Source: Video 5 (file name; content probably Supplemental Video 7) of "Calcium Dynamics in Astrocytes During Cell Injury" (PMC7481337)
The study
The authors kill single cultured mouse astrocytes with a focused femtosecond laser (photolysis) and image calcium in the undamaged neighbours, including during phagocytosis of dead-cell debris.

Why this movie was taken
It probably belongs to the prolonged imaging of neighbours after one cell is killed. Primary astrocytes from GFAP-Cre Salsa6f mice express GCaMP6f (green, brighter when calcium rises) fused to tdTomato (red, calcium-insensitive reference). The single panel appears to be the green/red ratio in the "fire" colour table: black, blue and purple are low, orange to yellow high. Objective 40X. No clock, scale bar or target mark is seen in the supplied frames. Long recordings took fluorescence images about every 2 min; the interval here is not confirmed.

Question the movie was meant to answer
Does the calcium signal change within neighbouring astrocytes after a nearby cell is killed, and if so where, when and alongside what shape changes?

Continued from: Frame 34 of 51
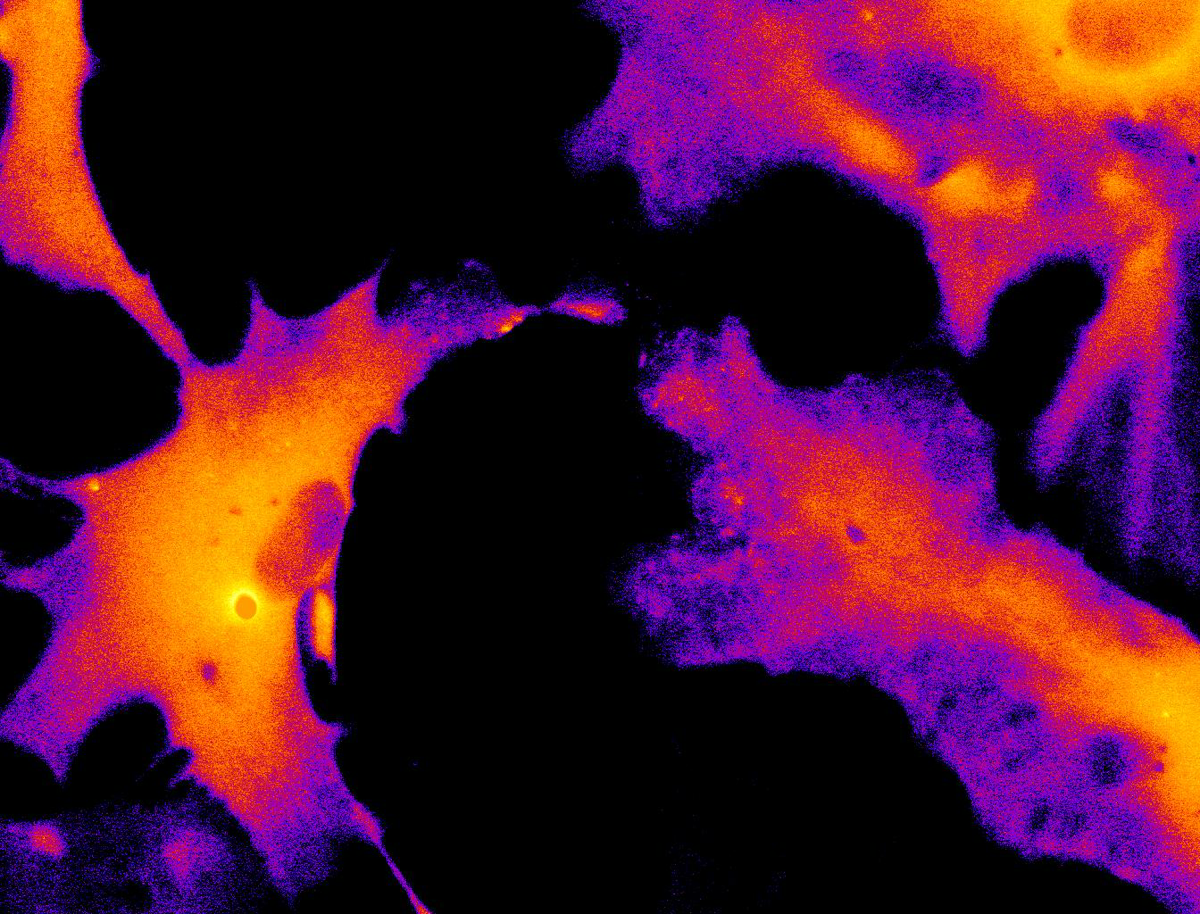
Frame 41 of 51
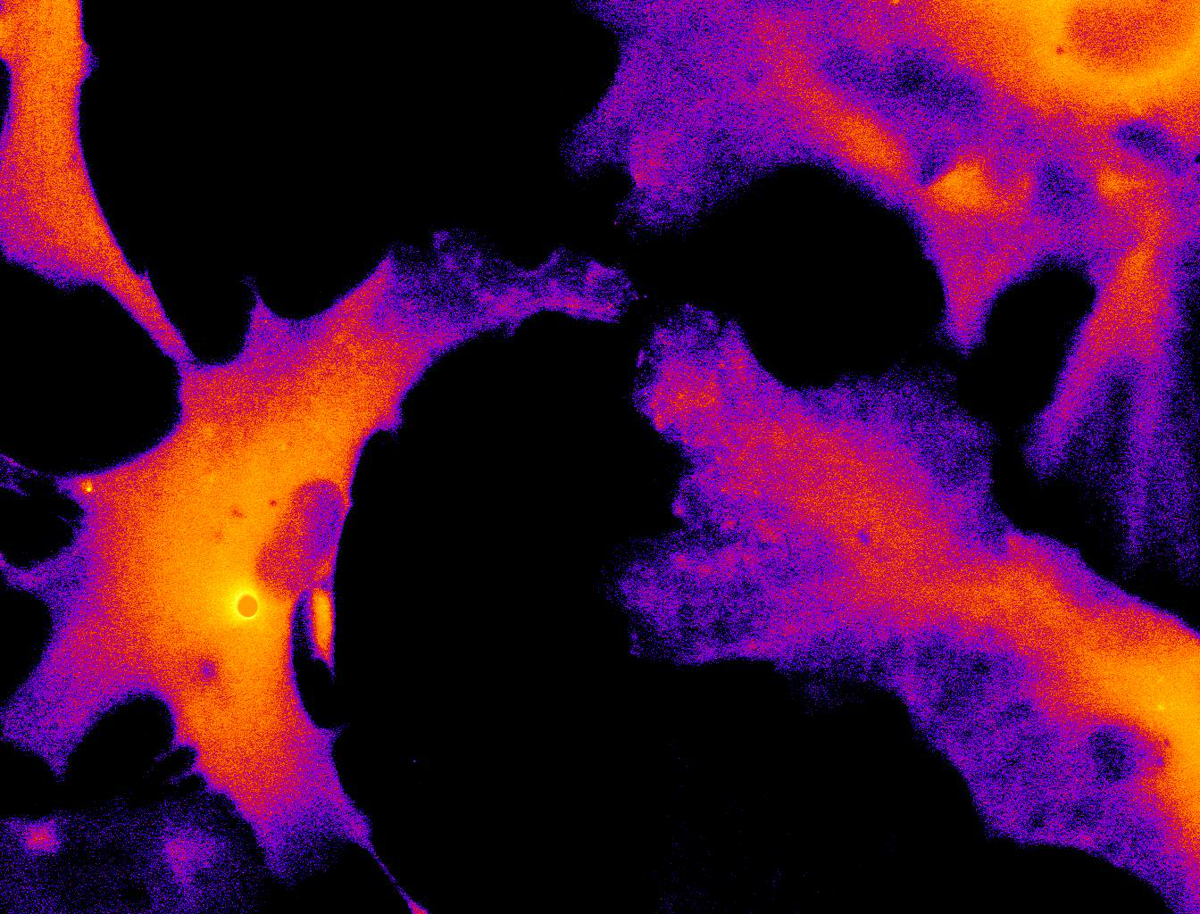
The large astrocyte is turning its process from a thin strand into a broad lamella, probably by Arp2/3-driven actin assembly along its sides. The narrow neck persists through frame 38, thickens by frame 39, and by frame 41 joins cell body to tip as one continuous, ruffled sheet. The tip itself advances little; its brief bright compaction at frame 40 reopens into a fan by frame 41, again favouring folding over a sustained calcium rise.

The broad astrocyte makes a third, much weaker ring behind the notch between its lobes. A grainy bright patch at frame 36 opens into an uneven ring around a dim centre at frames 37–38, with its brightest arc toward the notch; it is faint at frame 39 and gone by frame 40. Another shallow dorsal ruffle fits best, though a local calcium rise could contribute, and no new vacuole is left behind.

The same cell extends the thin margin of its upper lobe toward the large cell's tip and partly fills the notch. The gap between the two cells narrows, but contact is not visible, so restored coupling is unproven. The nearby vacuole becomes smaller and fainter while the large cell's inclusion stays crisp, fitting macropinosome shrinkage, though overlying cytoplasm could also mask it. Engulfment remains unseen.

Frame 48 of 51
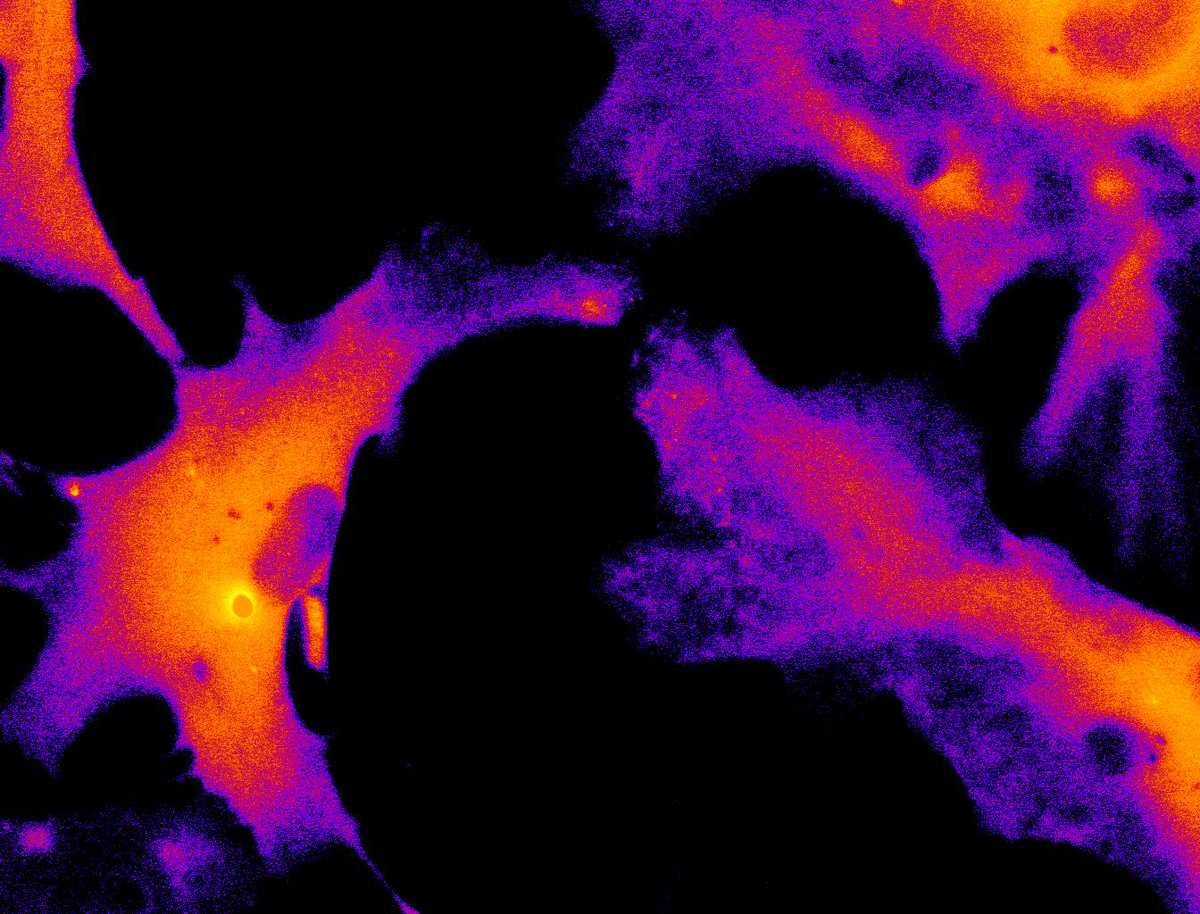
The survivors have mostly stopped advancing and are now remodelling their edges in place. The large astrocyte keeps its lamella but gains almost no ground. Its tip thickens at one corner in frames 42–43, reopens into a fan at frame 47 and gathers into a small bright spot by frame 48. It also pushes out a short side protrusion at frame 43 that is largely withdrawn by frame 45. Such cycles suggest that actin assembly at the edge is balanced by retrograde flow and myosin-driven retraction. The tip spot could still be a brief local calcium rise, but the cell body shows no matching one.

The broad astrocyte advances modestly, filling more of the notch between its lobes as its front becomes dimmer and more even, consistent with cytoplasm flattening into a lamella. No further dorsal ring forms. Its vacuole is still visible but is only a little over half its width at frame 34, further supporting macropinosome shrinkage.

A narrow gap remains between the two cells. Contact inhibition through membrane too thin to detect is possible, but unproven.

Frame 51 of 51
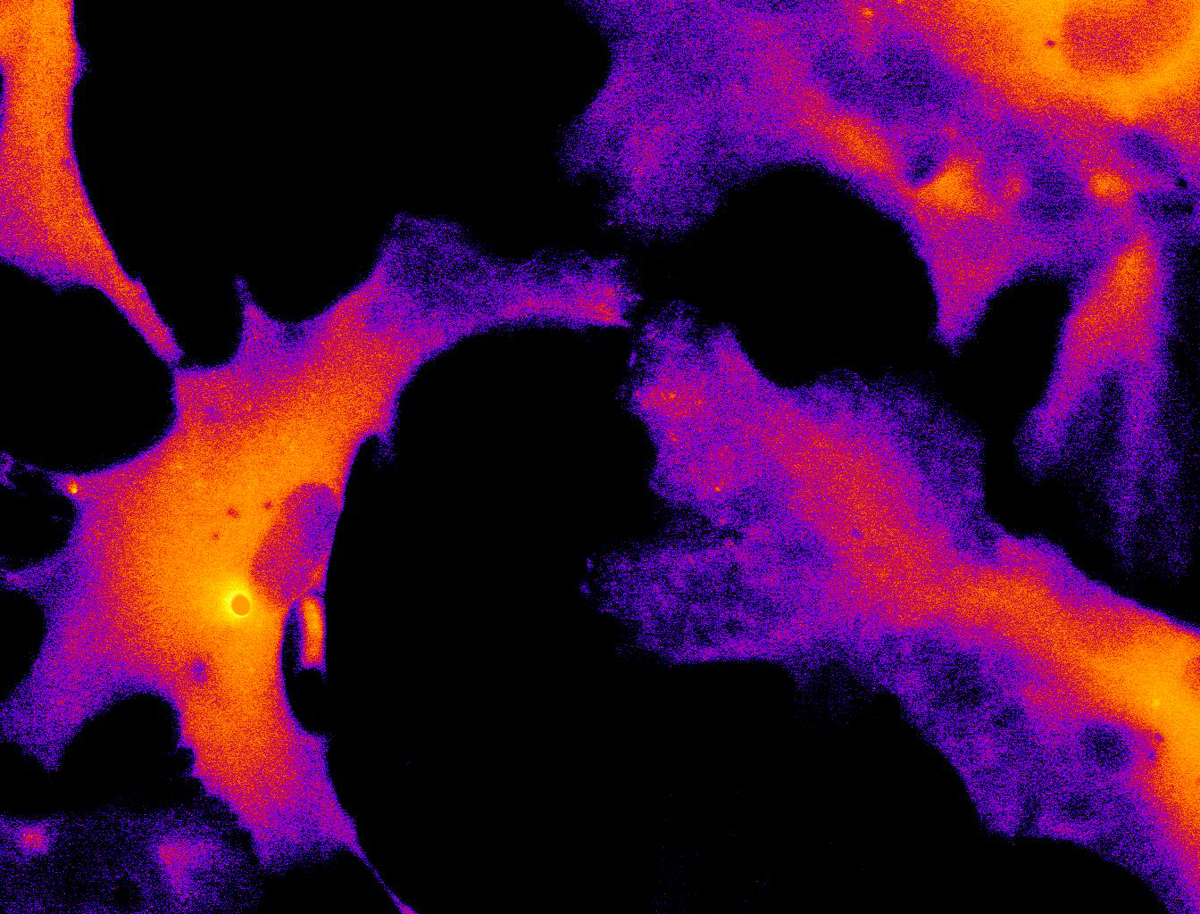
The astrocytes around the corpse site are still probing the narrow space between them, and two of their edges now almost meet. The large astrocyte's compact tip spot disperses by frame 49 and its tip reopens into a fan, again suggesting transient folding, though a brief local calcium rise remains possible. At frame 50 one corner of the fan sends a faint extension toward the upper astrocyte, gone a frame later. By frame 51 another, pointed corner reaches toward the broad astrocyte's upper lobe, bringing the gap to its narrowest, while the lamella behind it spreads a little sideways.

The main edge of the broad astrocyte's lower lobe holds its place. Thin arcs and specks lie just outside both its lobes, separated from them by a dark band. They are probably ruffled rims of lamellipodia too thin to register in between, so real membrane may extend beyond the visible edge and contact could already exist; debris is an alternative for isolated specks.

No neighbour shows a cell-wide calcium rise. Over the whole movie the body of the large astrocyte and part of the upper one lose about 30% of their signal, against about 13% in some other regions; bleaching, thinning or a slow calcium fall could each contribute. The movie ends with partial occupation of the gap, but neither clear engulfment nor a separable calcium response.

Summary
Astrocytes sense a neighbour's death through released signals such as ATP, gap junctions and lost contact, and can respond with calcium signals and actin remodelling. If frames are 2 min apart (unconfirmed), the movie spans about 100 min. The central astrocyte was stable through frame 7 and fatally injured by frame 8, then lost reporter and shrank to specks by frame 15. The large astrocyte, whose lamella was already patchy before the kill, made a small ring at frame 9. The two cells beside the corpse then formed larger rings, nearly complete at frame 12 and continuous by frame 13, probably circular dorsal ruffles; the broad astrocyte's ring closed by frame 18. It left tiny dark spots, then one vacuole from frame 21, probably macropinosomes, which shrank to about half its width by the end. A second ring formed at frames 25–27 and was gone by frame 30, and a faint third appeared at frames 37–39. The large astrocyte, whose link to the corpse had snapped, regrew a process from frame 19 and widened it into a lamella by frame 41. By frame 51 it nearly met the broad astrocyte, and the vacated space was only partly filled.

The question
Partly. The movie clearly shows where and when neighbours' signal changes: in the large astrocyte's lamella at frames 8–10, beside the corpse at frames 10–18, again in the broad astrocyte at frames 25–29 and 37–39, and at the large astrocyte's moving tip around frames 34, 40 and 48. Each change accompanies ruffling or spreading. The study's supplement describes a movie matching this one as concentric calcium signal constriction in three locations. The frames do not establish that these are calcium changes: signal follows apparent cell thickness, which a clean ratio should not do, and field-wide dimming at frames 8, 16 and 18 and the unusually sharp frame 27 suggest focus or exposure effects. In another recording from this study, whose display appears to keep ratio separate from brightness, ruffle knots beside a kill brighten roughly twofold at nearly the same ratio, while some neighbours' ratio rises clearly for about one frame just after the kill. By analogy, the rings here are probably mostly thickness, though local calcium rises remain possible. No cell-wide rise appears here, but a brief one between frames 7 and 8 could have been missed. Engulfment is not visible.

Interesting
1. The broad astrocyte ruffles dorsally three times, the last weakly, and a vacuole follows the first. Death signals may trigger macropinocytosis, perhaps to sample fluid or recycle membrane, but the large astrocyte was already patchy before the kill, so some ruffling is probably spontaneous. I am fairly confident about the ruffles, moderately about uptake, and unsure about the trigger. Test with LifeAct, fluorescent dextran, and PI3K or P2Y blockers, plus an unkilled control.

2. The large astrocyte regrows its severed process toward the corpse site, roughly along the line of the broken link. It could be following a chemical cue, leftover matrix or retraction fibres, or simply using free space. The growth is clear, but guidance is a guess. Test with apyrase, a cell-free gap, and directional analysis across many kills.

3. The large astrocyte keeps a round inclusion with a bright rim from frame 1 to frame 51, so it predates the injury. The rim could be a calcium microdomain around a vacuole or engulfed body, or just thicker cytoplasm. I have low confidence in the calcium reading. Test with separate GCaMP6f and tdTomato channels, z-stacks, LAMP1 labelling and BAPTA-AM.

